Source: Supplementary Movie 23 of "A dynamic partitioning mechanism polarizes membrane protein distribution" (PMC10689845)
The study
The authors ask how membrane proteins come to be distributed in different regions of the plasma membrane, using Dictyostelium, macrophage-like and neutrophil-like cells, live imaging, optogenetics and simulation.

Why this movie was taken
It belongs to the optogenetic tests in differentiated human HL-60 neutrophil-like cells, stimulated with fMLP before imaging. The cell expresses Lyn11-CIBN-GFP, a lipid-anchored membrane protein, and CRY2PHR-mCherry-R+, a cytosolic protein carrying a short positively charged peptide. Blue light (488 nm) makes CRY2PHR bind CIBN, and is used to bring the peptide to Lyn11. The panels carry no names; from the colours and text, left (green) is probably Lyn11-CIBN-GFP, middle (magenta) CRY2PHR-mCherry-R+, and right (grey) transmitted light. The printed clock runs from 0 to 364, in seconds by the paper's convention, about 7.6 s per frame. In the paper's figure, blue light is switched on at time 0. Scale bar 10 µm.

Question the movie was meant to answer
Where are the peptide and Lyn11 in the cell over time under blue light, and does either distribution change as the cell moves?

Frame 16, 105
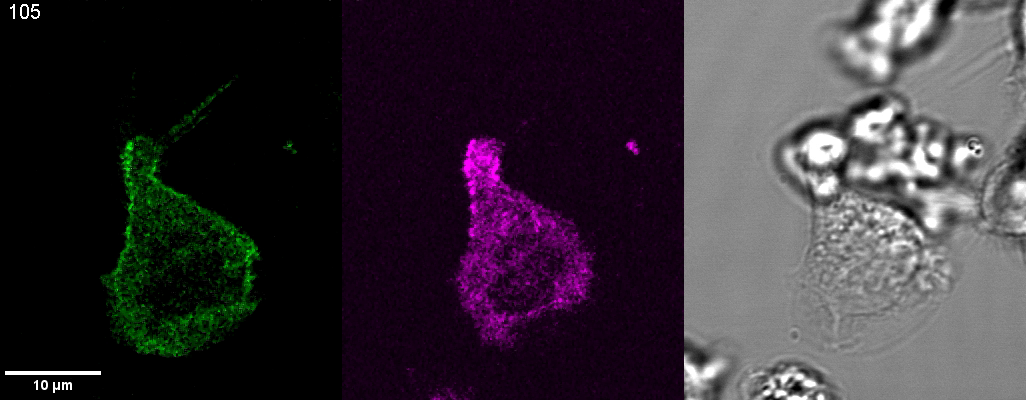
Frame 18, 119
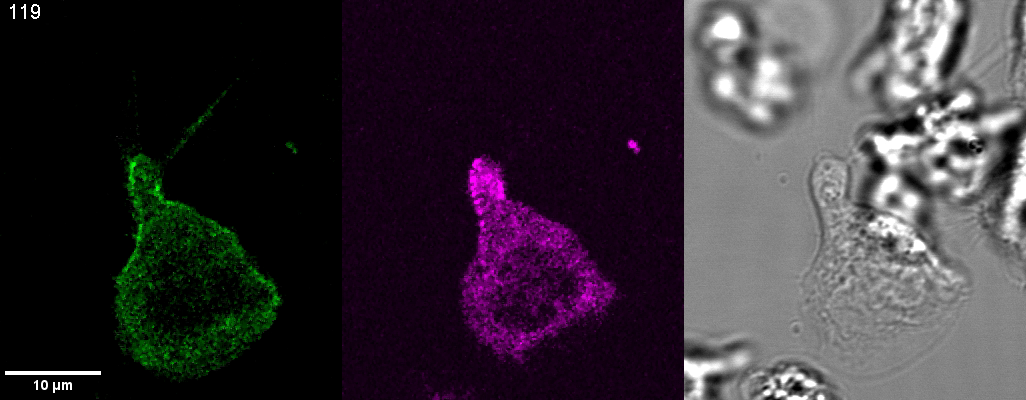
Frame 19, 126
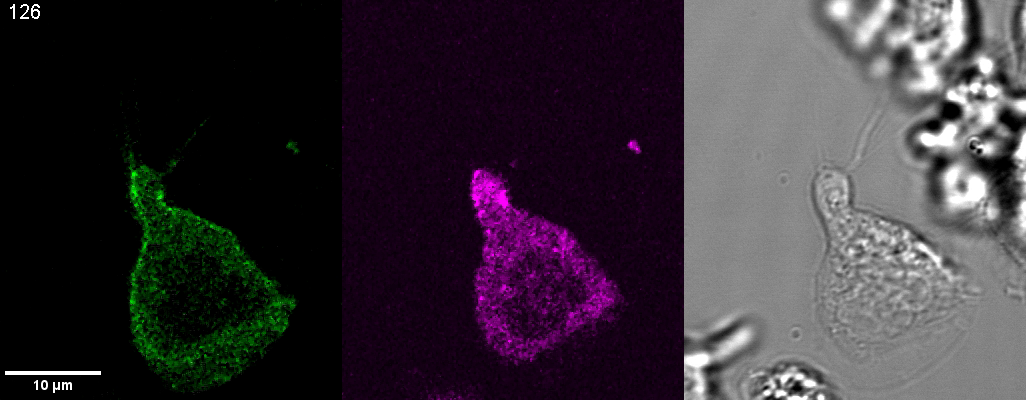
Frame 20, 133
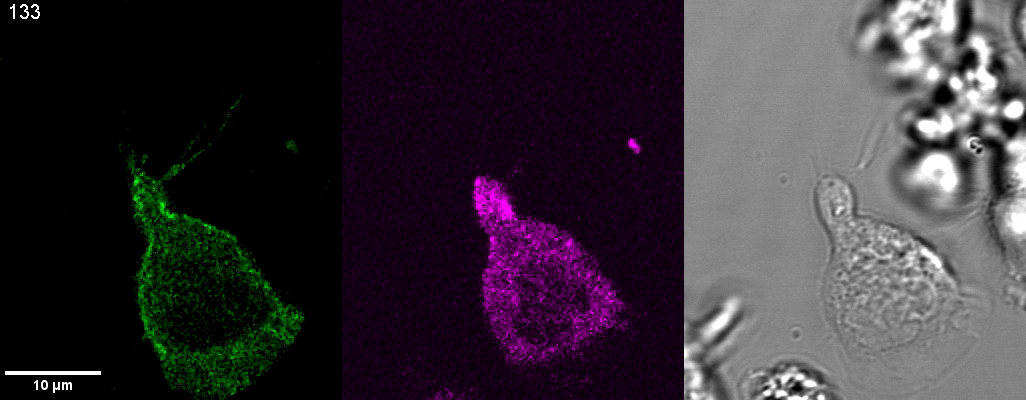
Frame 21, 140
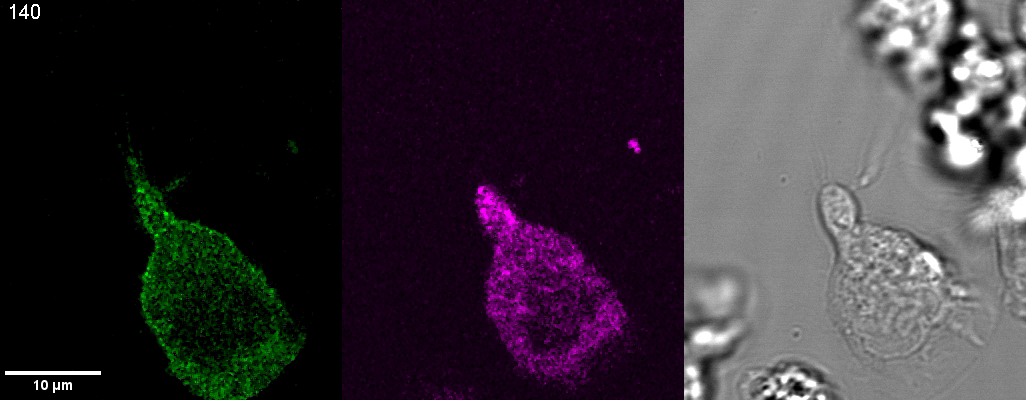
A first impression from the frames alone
The new rear crescent seems to grow at the outer edge of the old tail, suggesting retained rear memory. Seen: the outer edge of the first tail carries a peptide rim, scattered peptide spots remain on it at clock 217-245, and the intense streak of 266-273 starts along the same edge before thickening into the crescent. Although the cell reversed, part of the old back appears to stay back. The notes stress reversible rear identity. Inference: pre-clustered peptide and Lyn11, cortical myosin or lipid composition may mark this patch, which could explain why the second tail enriches faster and more strongly. The chance that the edge merely ended up at the rear remains.

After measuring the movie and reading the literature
New cell rear forms on old tail's flank
In the one turning cell filmed, the bright patch at the new rear appeared on the outer edge of the old tail, but an equally bright patch on the tail's other edge lost its membrane-protein signal beside the new front, so the place was kept while a lasting molecular memory is not shown.

This is one turn in one cell, and the test that would decide the claim, marking Lyn11 in the first tail and following it, cannot be run on the movie. My substitute, matching rim texture through the turn, failed.

The first reader's observation holds. Until clock 203 the cell drags a narrow tail at upper left. Its lower-right front collapses, a new front grows from the cleft beside the tail, and by clock 273 a bright crescent lies at the rear. Measured from the base of the old-tail fibre, the outer-edge peptide peak lies at 4.5-7 um before the turn, 7-9 um during it and 6-8 um as the crescent forms. The rear thus forms on the outer flank of the old tail; this is not a head-to-tail reversal.

Molecular memory is not shown. The tail carried two patches rich in peptide and Lyn11, one on each edge, of similar brightness in frames 24-30. The inner one even kept more Lyn11 in frames 31-32. Yet only the outer one becomes the crescent; by frame 33 the inner patch, next to the new front, is no longer Lyn11-rich. A peptide spot remains near there, but inside the cell and without Lyn11, and may be another object. Prior brightness did not predict the winner, one of two patches; distance from the new front fits, but was not tested.

Some measurements point the other way. Peptide on the outer edge stayed 1.5-2 times the rest of the rim through the dim phase. Lyn11 was locally enriched there before, fell to rim level, robustly only at frame 32, and was back at frame 33 near the same spot. Whole-cell signal dipped too. A small residue could therefore have biased the site.

What concentrates the proteins is also open. The edge between the two fibre groups shortened from 30 to 10 um while its summed Lyn11 fell, so compression without net import could raise density; the authors' partitioning could as well, and Lyn11 still leaves the front in their ROCK-inhibited cells. Landmarks were placed by hand in one optical section, and four missing clock values leave 14 s gaps during the turn.

Fig. 7e shows both tails but skips the turn. Rear stability and U-turning are established in neutrophil-like cells (PMC8595366). What is left is a one-cell description of which tail edge becomes the next rear: a new case of a known kind, of low-to-moderate interest.

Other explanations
1. Pre-clustered peptide/Lyn11 seeds the crescent (15%). For: same edge; small Lyn11-positive cluster at frames 24-30 and at frame 33 near the same spot; the dim interval is two images in which the whole cell is dim. Against: Lyn11 at the outer spot falls to 0.83 at frame 32; the inner patch, equal before and richer in Lyn11 at frames 30-32, did not become rear.
2. Unseen cortical or lipid mark persists (15%). For: neutrophil-like rears are known to be refractory. Against: nothing here measures it.
3. Assembly at whatever edge is geometrically rear (10%). For: the crescent broadens to 7-8 um and its peak moves from 0.27-0.33 to 0.40-0.60 of the inter-fibre edge, so on that frame it is not one fixed point; one event cannot exclude coincidence. Against: near-constant distance from the tail tip.
4. Focus, cytoplasmic peptide or saturation. Contributes to the dim phase and to the later peptide-only inner spot; does not explain Lyn11 contrast of 2.04 in frames 37-49 against a control maximum of 1.55.

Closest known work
PMC8595366 (passages read), nearest: HL-60 rears are refractory to new fronts through RhoA/ROCK/myosin II; polarized neutrophils often U-turn; it discusses earlier directional memory partly tied to moesin (its ref. 12, Prentice-Mott 2016). Same: an old rear resists becoming front. Differs: channels, Cdc42/myosin readouts, no recruited peptide, no rear-edge tracking. Left as new: only a one-cell description of which of two tail patches becomes the next R+/Lyn11 crescent.
PMC2671458 (passages read): flotillin caps suggested to mark the future uropod. Differs: mainly fixed-cell staining, first polarization.
PMC7877599 (opening only): Dictyostelium, about 20 s memory of the last pseudopod; front-based.
PMC10689845, source (passages and figures read): R+/Lyn11 at both tails of this cell, no ancestry.
Prentice-Mott 2016 was not returned by search; known only through PMC8595366.

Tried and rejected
Rim-texture matching for material continuity: ambiguous across frames 28-34 (Lyn11 frame 31-32 r = 0.25; peptide 33-34 0.61 at 5.0 um against 0.52 at -1.0 um), while on the visible crescent (frames 36-42) the best match reached r = 0.87 but some pairs stayed ambiguous (peptide 41-42: 0.52 against 0.50).
My earlier statement that the inner patch simply faded used the strongest inner-edge value per frame; tracking shows peptide stays bright (131-156) in an interior spot while Lyn11 is lost, so it is narrowed to loss of the Lyn11-rich edge patch.
My earlier statement that there was little Lyn11 to retain is withdrawn: small clusters existed.
Lowest-point arc sums dropped, not a material landmark; fibre bases may slide. Tip in frames 20 and 22 unreliable.

